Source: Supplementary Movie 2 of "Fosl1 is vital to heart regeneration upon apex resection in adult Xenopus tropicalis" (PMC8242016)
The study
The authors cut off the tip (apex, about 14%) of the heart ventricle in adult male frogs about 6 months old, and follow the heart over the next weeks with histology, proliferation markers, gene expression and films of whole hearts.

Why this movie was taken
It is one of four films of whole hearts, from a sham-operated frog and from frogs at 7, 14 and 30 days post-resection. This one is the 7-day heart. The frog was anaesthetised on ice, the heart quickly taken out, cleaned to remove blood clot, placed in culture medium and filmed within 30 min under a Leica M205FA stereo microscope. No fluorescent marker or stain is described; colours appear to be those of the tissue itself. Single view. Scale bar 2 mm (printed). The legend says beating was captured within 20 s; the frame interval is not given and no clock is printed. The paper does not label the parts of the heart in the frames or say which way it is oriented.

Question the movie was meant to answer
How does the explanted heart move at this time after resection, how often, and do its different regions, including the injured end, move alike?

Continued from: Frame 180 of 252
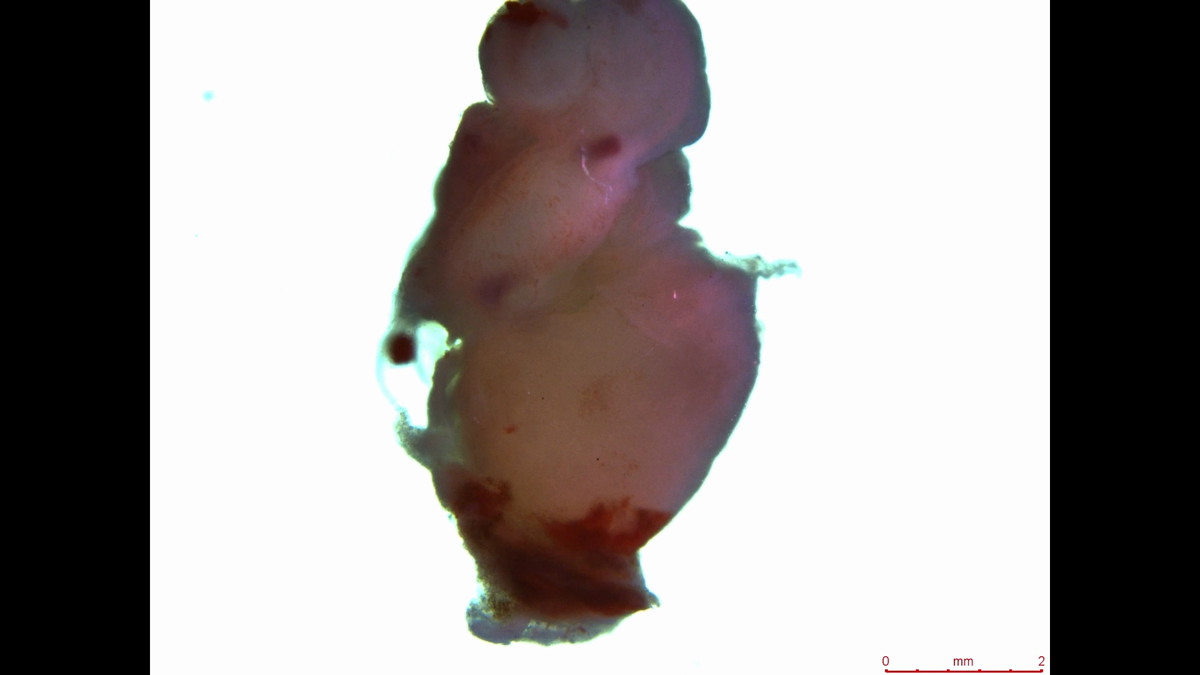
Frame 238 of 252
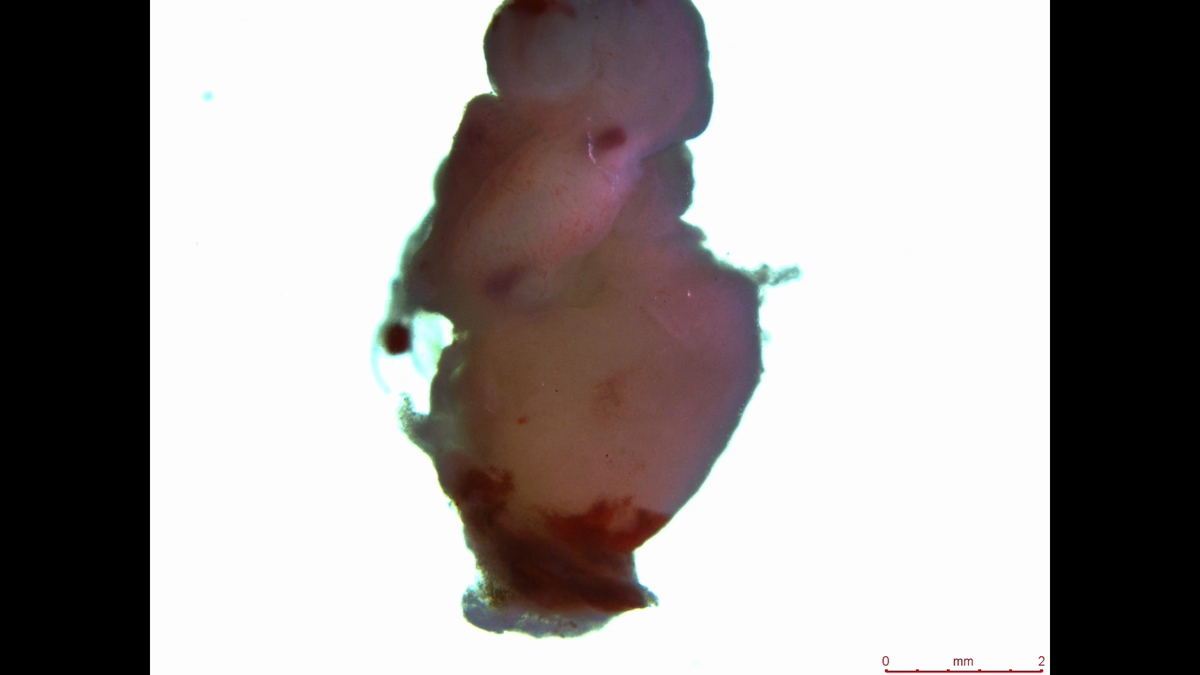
The ventricle is caught in contraction. It beat once from about frame 188 to 205, sat out the next outflow cycle, and began again near frame 226, so it still answers every second trunk swing. The swings remain about 19 frames apart, and nothing suggests that the pacemaker is failing.

In the present beat the trunk swings toward the convex flank and drifts back, the wall marks draw together by 2%, and the trunk lifts by about 0.25 mm while the conus barrel is drawn out by about 0.12 mm. The wall is again 3 to 4% darker, which fits thickening muscle. The ventricle also appears to roll or twist about its long axis: its surface flecks lie 0.13 to 0.2 mm further toward the convex flank than before, yet that flank's outline has moved much less. Obliquely wrapped muscle could produce this, as could an empty heart rolling on its support.

The cap does not follow. Its convex side drifts slightly the other way, so the strip of wall above it stretches by about 9% at the peak, and its lower rim tilts up, shortening its visible depth by up to 10%. The injured end thus moves unlike the ventricle above it, which fits passive tissue, though the muscle beneath is hidden.

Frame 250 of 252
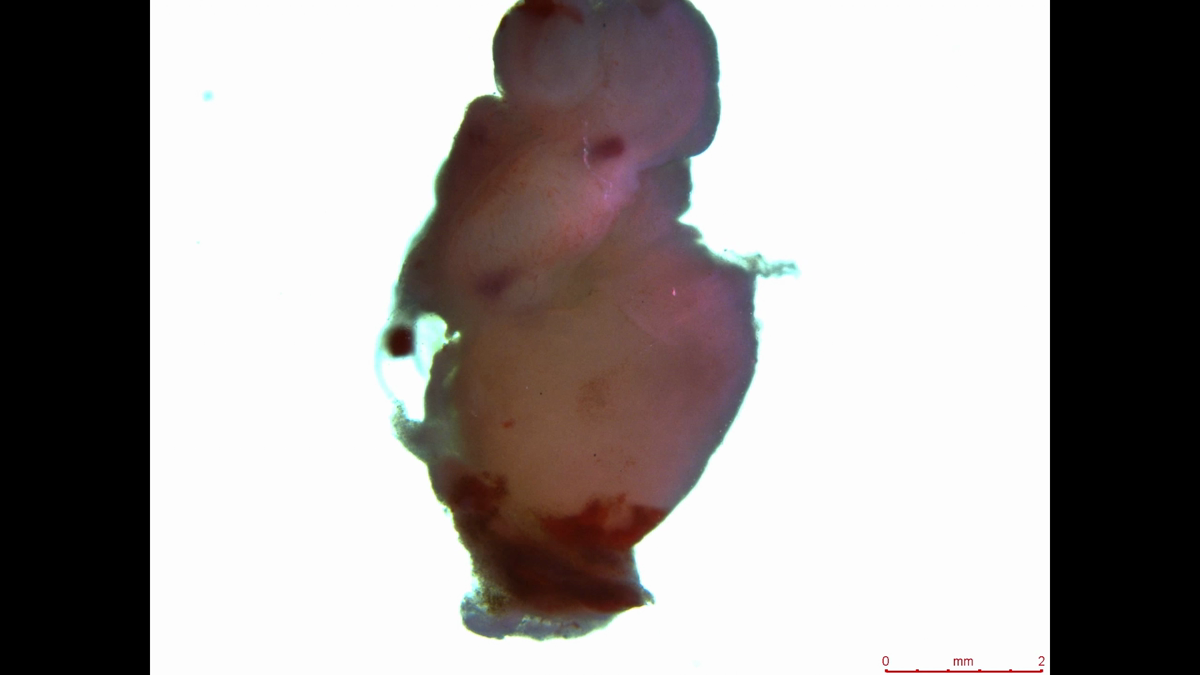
The ventricle relaxes. The marks across its wall move apart again by 2%, the wall lightens, and its surface flecks return by 0.17 to 0.2 mm toward the conus's free flank, mostly in the second half of the interval, while the convex outline retreats far less. The roll therefore belongs to the ventricular beat, which comes with every second outflow cycle. Untwisting of obliquely wrapped muscle could produce it, as could the empty organ rolling on its support.

The trunk meanwhile makes another quick swing of about 0.25 mm and drifts back. This swing begins while the ventricle is still shortened, as on earlier alternate cycles, and no new ventricular contraction has followed by the end of the interval. The conus barrel shortens by about 0.06 mm as the lift is released and has barely begun to lengthen.

The cap swings about 0.15 mm with the trunk, peaking one new image later, and returns nearly to its start. As the ventricle relaxes, the stretched strip of wall above its convex side shortens again and the cap regains its visible depth, so the deformation is elastic. The two-to-one rhythm persists to the film's end. Towing of the injured end remains likeliest; the muscle beneath stays untested.

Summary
This isolated frog heart drives its own beat, but its regions keep two rhythms. The trunk and conus swing about every 19 frames, 13 times from frame 10 to frame 240, or close to 40 per minute if the film spans 20 s. The ventricle contracts only about every 38 frames, six times, starting near frames 36, 75, 113, 150, 188 and 226. In each contraction marks across its wall draw together by 2 to 3%, the wall darkens by 3 to 5%, and the trunk lifts about 0.3 mm. In the cycles between, and in the first two of the film, the trunk moves but the ventricular wall shows no comparable shortening and no darkening beyond about 1%.

Each ventricular beat starts about five frames after a trunk swing, so the swing is probably atrial, although conus muscle could contribute, and about every second impulse seems to fail. Ventricular outline area changes by 2% or less, so ejection is not demonstrated. The heart drifts by about 0.1 mm, without visible swelling or contracture.

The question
The movie answers this largely. The outflow end moves most and most often; the ventricle beats at half its rate, about 20 per minute. The presumed injured end does neither: it swings 0.15 to 0.25 mm with every trunk swing, and with each ventricular beat the blood-rich cap's convex side stays behind, the strip of wall above it stretches by 8 to 9%, and the cap tilts and foreshortens by about 7% in area, then recovers. It is in step with the trunk or one new image later, the limit set by repeated frames.

Passive towing of the cap is likeliest, but the cap hides the muscle beneath, and a single view cannot separate shortening fully from rotation. In the authors' sham, 14-day and 30-day films every region keeps one period and no alternation appears. With one heart per film, after anaesthesia on ice, this pattern cannot be attributed to resection.

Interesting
1. The ventricle answers every second outflow cycle after at least two unanswered ones. Each ventricular beat lasts about as long as one cycle, so the next impulse may find it refractory; block in the atrioventricular canal is the alternative, and would better explain the early unanswered cycles, which met a relaxed ventricle. Group beating was first described in the isolated frog heart (PMC11604727). I am confident of the pattern and moderately confident that it is a conduction or refractory failure. An ECG or voltage imaging of atria and ventricle, with rewarming, would test it.

2. The wall just above the cap stretches while the ventricle contracts. A non-contracting border strip would do this, but a cap held by its support while the ventricle rolls beneath could look the same. My confidence in a contractile defect is low to moderate. Calcium imaging and strain mapping from two views, before and after blebbistatin, would separate these.

3. A blood-tinted smudge in the mid-ventricle spreads from about 0.07 to 0.16 square mm over the film, while fixed marks nearby keep their spacing. Red cells may be worked along between trabeculae or seep onto the surface; I am unsure which. Labelled red cells or sections of the same heart would tell.

